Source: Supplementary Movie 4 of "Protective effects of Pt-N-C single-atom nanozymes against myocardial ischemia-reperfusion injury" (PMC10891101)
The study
The authors made PtsaN-C, a nanozyme with single platinum atoms on nitrogen-doped graphene quantum dots, designed to break down reactive oxygen species, and tested it in cultured heart cells and in mice with myocardial ischemia/reperfusion injury. In culture the injury is mimicked by oxygen-glucose deprivation followed by reoxygenation (OGD/R).

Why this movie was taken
It is one of four movies of primary neonatal rat cardiomyocytes (NRCMs), isolated from 1 to 3 day old Sprague-Dawley rats: unstimulated, with PtsaN-C alone, after OGD/R, and after OGD/R with PtsaN-C. This is the last condition. The OGD/R protocol, described for the H9C2 cell line, is 8 h in 0.1% oxygen without glucose or serum, then 12 h of normal oxygen in complete medium with PtsaN-C (10 µg/ml); it is not stated whether NRCMs had the same times. Single grey panel, apparently transmitted light with no fluorescent marker; the authors say a confocal microscope was used. 49 frames; frame interval and scale are not given and no clock or scale bar is visible.

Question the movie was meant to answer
What contractile activity, if any, do the cardiomyocytes show in this condition?

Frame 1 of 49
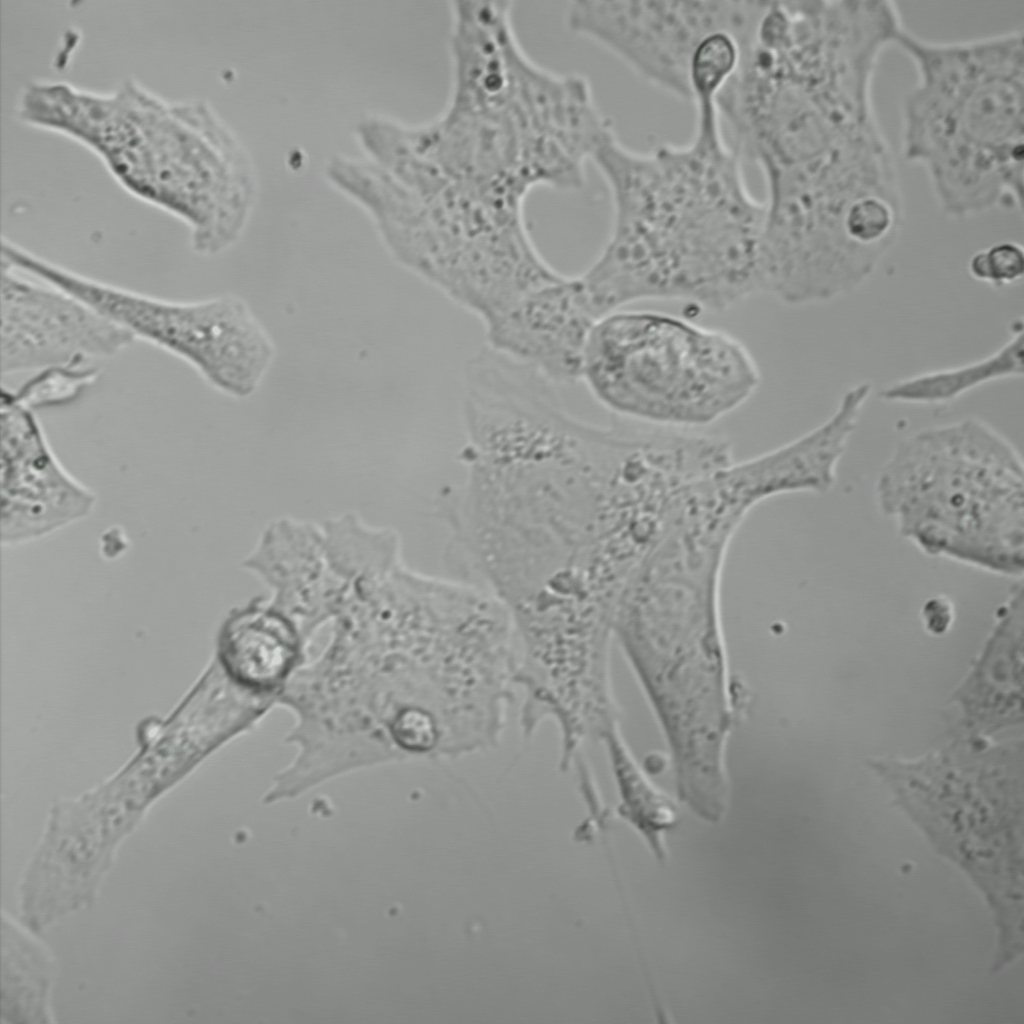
Neonatal rat cardiomyocytes beat in culture without a nerve or pacemaker tissue. Immature cells depolarise spontaneously, L-type channels admit calcium, the sarcoplasmic reticulum releases more, and myofibrils shorten until SERCA and Na/Ca exchange clear the calcium; gap junctions let touching cells fire together. Oxygen-glucose deprivation starves this cycle of ATP, and reoxygenation is known to add a burst of mitochondrial reactive oxygen species that damages calcium handling, membranes and myofibrils. PtsaN-C is meant to scavenge those species, so the test is whether treated cells still contract.

Here many cells remain attached and well spread, with broad thin lamellae, intact outlines and, in several, a visible oval nucleus amid granular cytoplasm, probably mitochondria, vesicles and lipid droplets. Their adhesions are evidently holding, though spreading alone does not prove viability. The culture is sparse: a central group and an upper group touch or overlap and could couple electrically, while others stand alone and would have to pace themselves. A few rounded bodies and scattered fragments may be dying cells or debris, from the injury or from isolation. No striations are resolved, so some spindle-shaped or very flat cells could be fibroblasts. One still frame cannot reveal beating; rhythmic shortening that tugs on neighbours would.

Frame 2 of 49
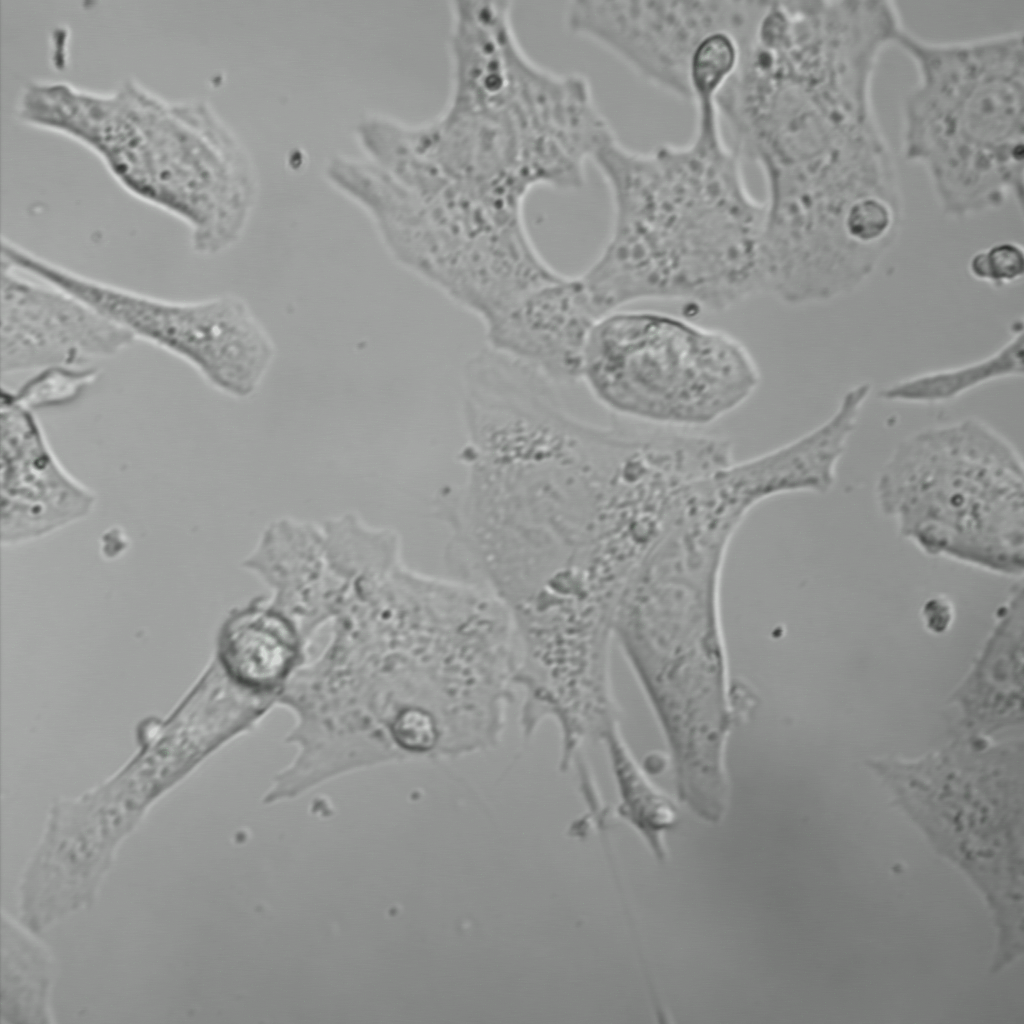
No cell visibly contracts over this interval. The central group, the upper group and the isolated cells keep the same outlines, and their nuclei and cytoplasmic granules stay in register, so no myofibril shortening is large enough to pull on an edge or a neighbour. Time did pass between the frames: small loose particles drift or turn, and a fragment beside the long central cell changes shape while the cell margin it touches stays put. That looks like passive Brownian motion or fluid flow rather than force from the cell.

The stillness does not mean the cells have lost contractility. Neonatal cardiomyocytes spend much of each cycle relaxed, with cytosolic calcium low, so both frames could fall in diastole or at matching phases of a beat. Quiescent cardiomyocytes or non-contractile fibroblasts would look the same, and with the frame interval unknown, two frames cannot separate these.

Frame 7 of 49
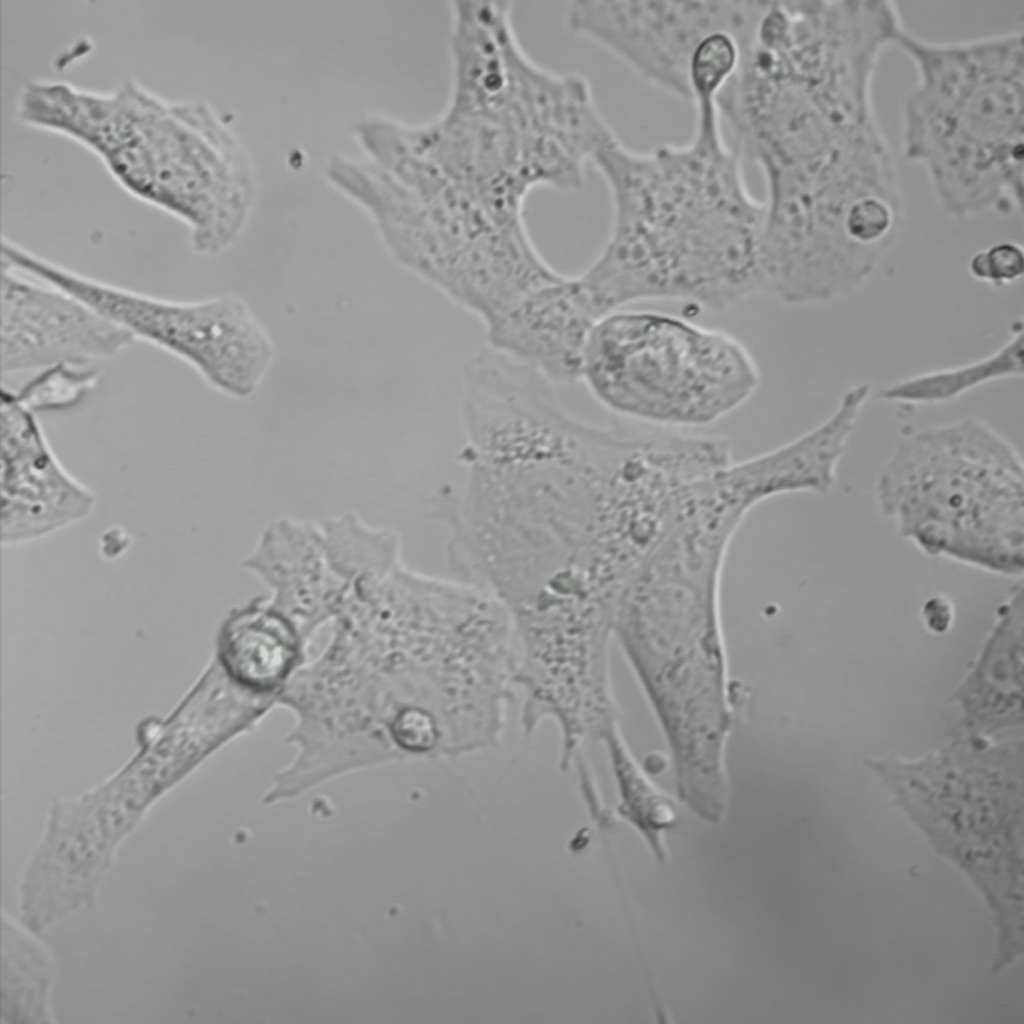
The cells stay nearly still across frames 3 to 7, but the lower pair may give a faint twitch at frame 3. The rounded body at the junction of the elongated cell and its spread neighbour shifts by about a hundredth of its width along the elongated cell's axis, the neighbour's granules follow, and both are back by frame 4. Two touching cells moving together while the rest of the field holds is unlike drift, so this could be the tail of a contraction whose peak was missed, though it is close to the limit of what can be seen.

At frame 7 a thin strand and the refractile fragment attached to the cell at the left edge of the field also jump together and recover by frame 8's neighbouring rest position has yet to be seen, so a tug from a cell cannot be told from a loose flap moving in the medium.

Elsewhere the central and upper groups hold their margins, and the thick oval cell shows no beat. Free particles keep wandering and a rod-shaped one turns, so appreciable time probably passes. The quiet cells may be quiescent through failed pacing, poor calcium cycling or low ATP, or may be fibroblasts. Stable adhesions and the absence of new blebbing argue against acute collapse, but do not demonstrate rescue by PtsaN-C.

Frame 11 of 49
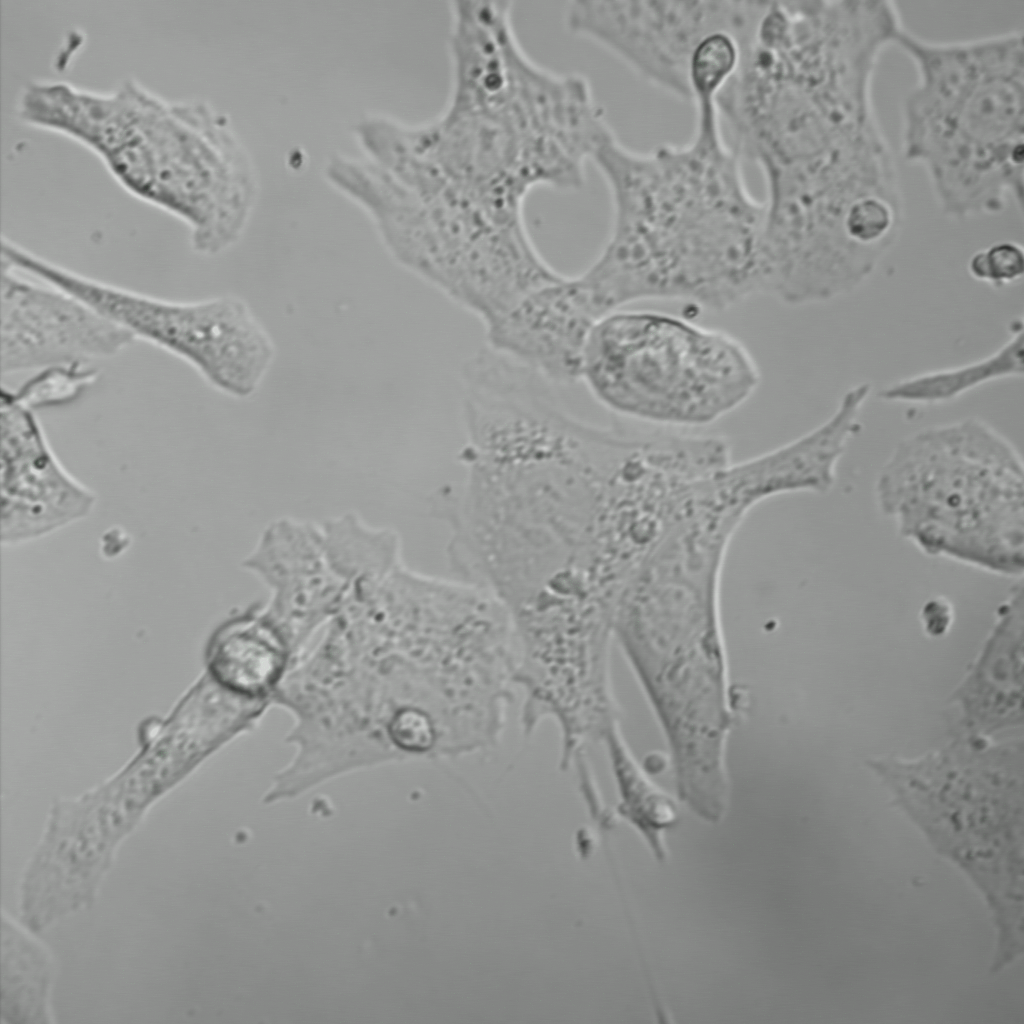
The elongated cell beside the spread cell of the lower group now appears to contract, the first beat-like movement in the movie. After staying still through frame 10, the rounded body at its junction with the spread cell jumps along the elongated cell's axis, toward its far end, between frames 10 and 11. The neighbour yields: the opening between them stretches into a longer slit, and nearby granules shift slightly the same way, while the far tip and the spread cell's outer edge hold. Force is therefore probably passing through a cell contact, with adhesions resisting it.

An abrupt onset after rest fits calcium-triggered myofibril shortening better than gradual crawling, and suggests this cell was in a long diastole rather than permanently quiescent. Sudden slipping of the rounded body is less likely because the neighbour deforms too. Recoil and repetition are still needed to establish beating. The other cells do not visibly join in, so any excitation is local or their response is too weak to see.

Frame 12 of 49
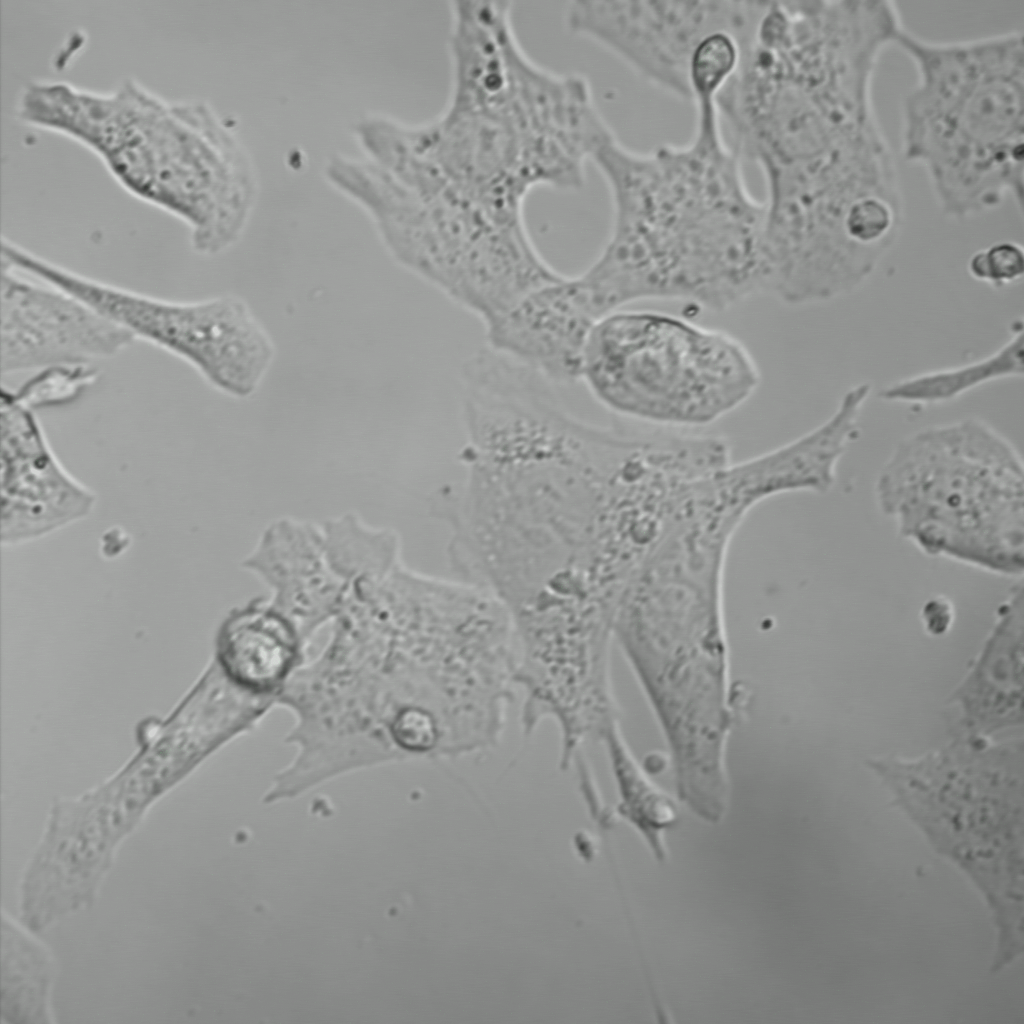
The elongated cell now relaxes, completing the contraction and recoil expected of a heartbeat. Its rounded body springs back toward the spread neighbour, and the stretched slit between them becomes shorter and wider as the load comes off. The neighbour's nearby granules ease back slightly the same way, while the outer edges of both cells stay anchored.

Cytosolic calcium is probably falling as SERCA and Na/Ca exchange clear it, so cross-bridges release; titin, the cytoskeleton and the stretched neighbour could then supply the restoring force. Such a quick reversal strengthens the case for a myocyte twitch and argues against crawling, one-way slipping or sustained hypercontracture, which would leave the body displaced.

This is one cycle, so rhythm remains unproven. The other cells still show no matching shortening, and the spread neighbour appears to be moved passively, so there is no visible sign of excitation passing through the group.

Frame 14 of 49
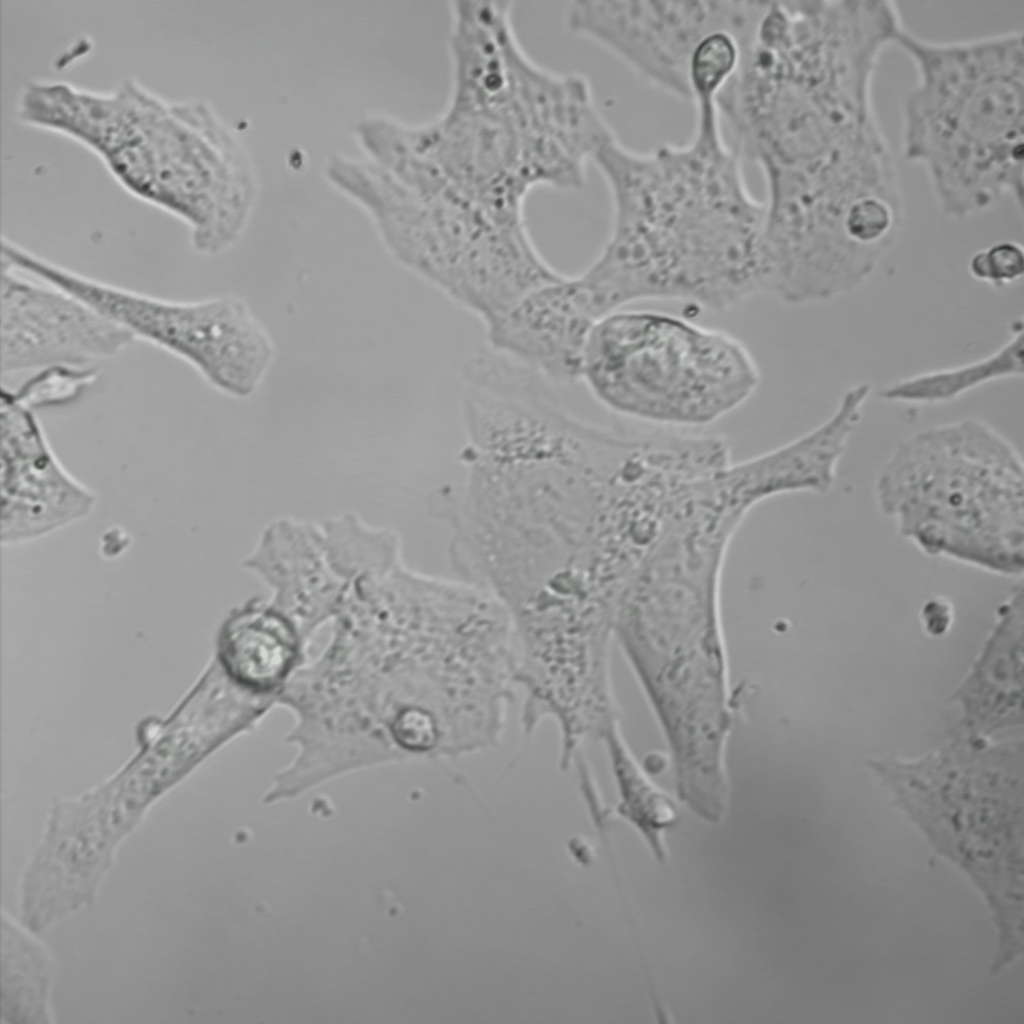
The elongated cell has returned to rest and stays there, with no second twitch through frame 14. Its rounded body and the slit beside the spread neighbour hold the positions they regained on recoil, so most of the visible relaxation was already over by frame 12. The contraction left no obvious residual shortening, which argues against sustained contracture, although calcium itself is not measured and a small rise in resting tension could go unseen.

The cell is probably in diastole, with cytosolic calcium low while its membrane drifts back toward threshold. Whether that drift is regular pacemaking or an occasional spontaneous calcium release cannot be told from one beat.

The central and upper groups also stay still, so no delayed response follows the twitch. Only free particles drift and the loose fragment beside the long central cell changes shape, again without moving the cell's edge.

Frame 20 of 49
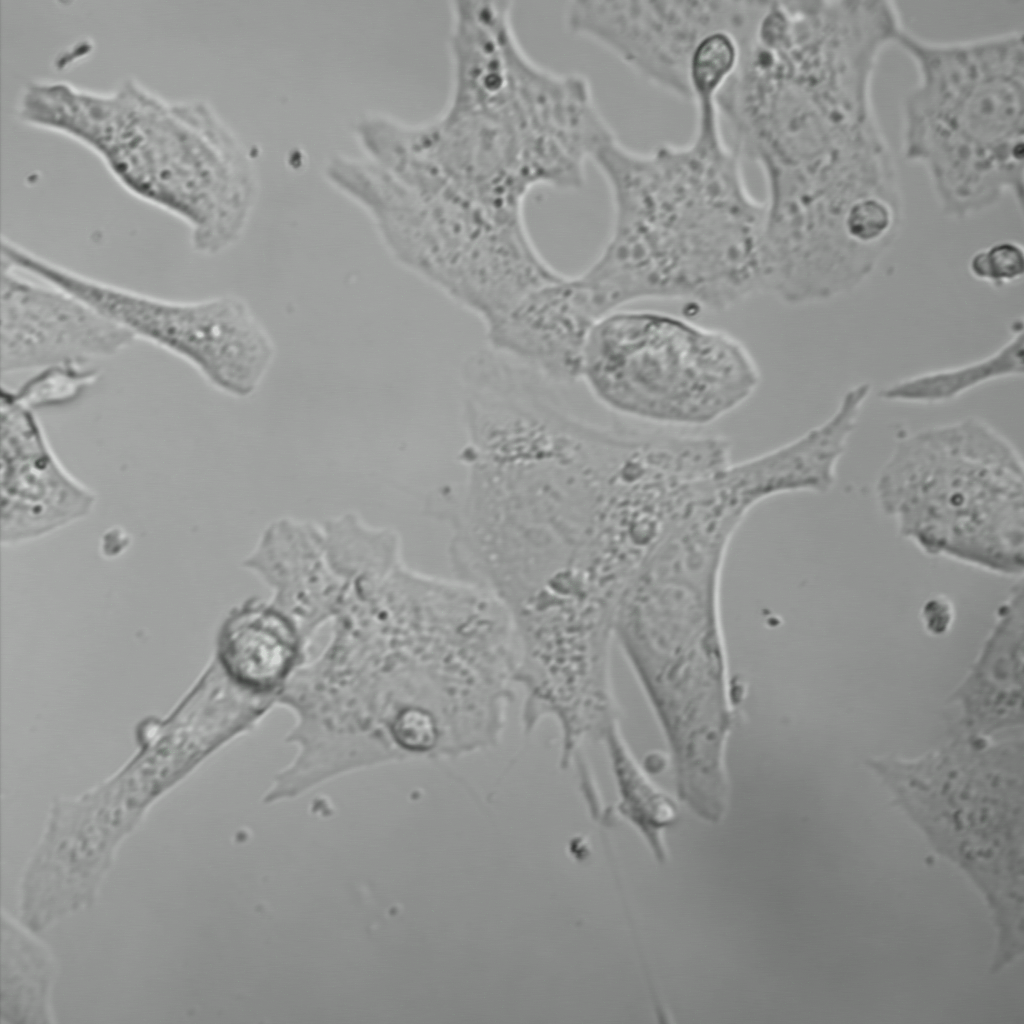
The elongated cell stays in diastole, with no second twitch visible through frame 20. Its rounded body and the slit beside the spread neighbour keep their recovered positions in every frame, and neither the neighbour nor the central and upper groups shorten. Only loose particles move, including the fragment that shifts against the long central cell's stationary edge.

This pause now covers eight frames after recoil, close to the stillness seen through frame 10, so any rhythm would have to be slow compared with the sampling. Because the displaced state appeared in only one frame, however, a brief beat falling between frames could be missed.

The cell's membrane may be drifting slowly toward threshold, or the earlier twitch may have been an isolated calcium release; the movie cannot distinguish these. The lasting return to rest length weakens the idea of contracture, but one observed beat in one cell says little about rescue by PtsaN-C.

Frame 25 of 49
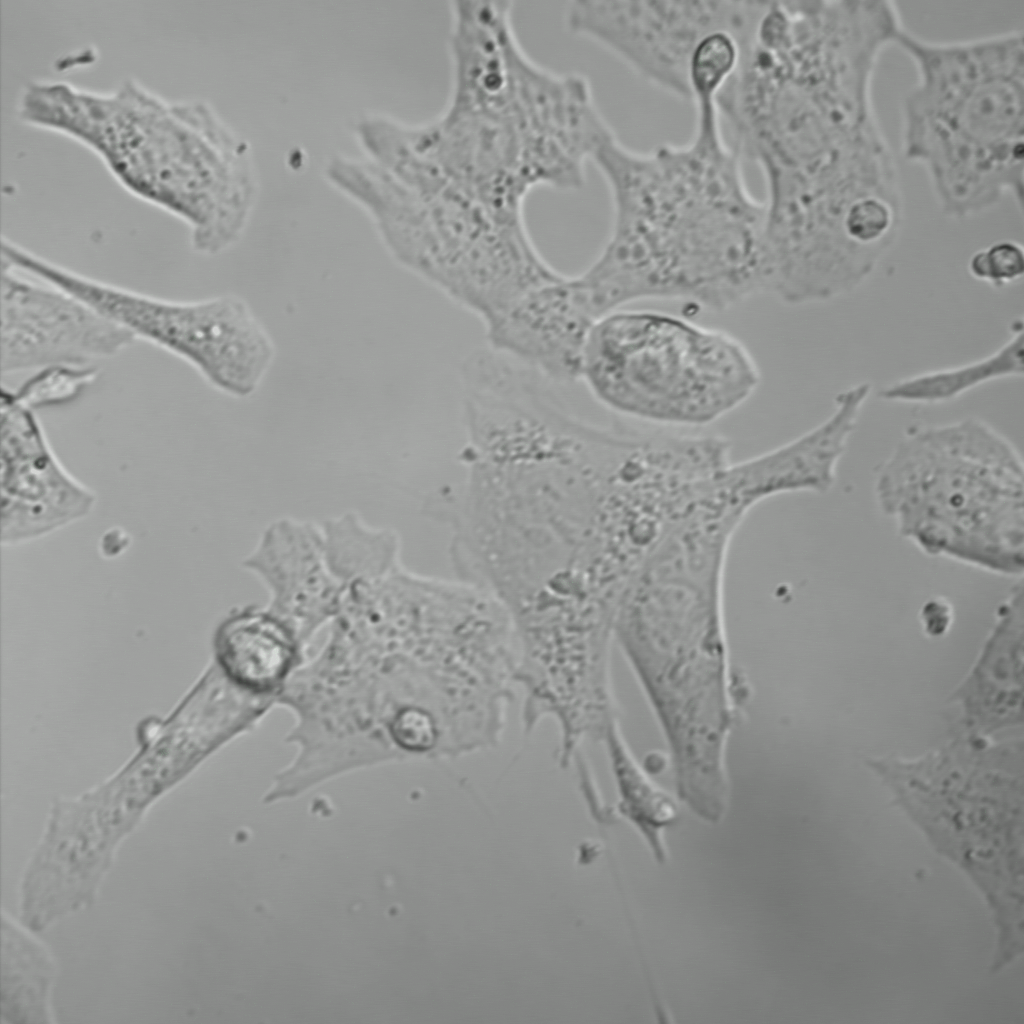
The elongated cell appears to begin a second contraction, so the twitch at frame 11 now looks less like a one-off. It rests through frame 24, then at frame 25 its rounded body shifts toward its far tip and the slit beside the spread neighbour narrows slightly. The displacement is smaller than in the first twitch, perhaps because this frame catches the beat early or late, or because the contraction is weaker. Recoil is still needed to confirm it.

A dark granule in the spread neighbour moves the same way, at least as far as the rounded body, while that cell's outer margins hold. This weakens my earlier reading that the neighbour is simply pulled; it may be shortening too, perhaps through gap-junction coupling, though a soft interior could also be dragged.

The two events are 14 frames apart, consistent with slow spontaneous firing, but one interval cannot establish rhythm. The central and upper groups remain still, so activity stays local.

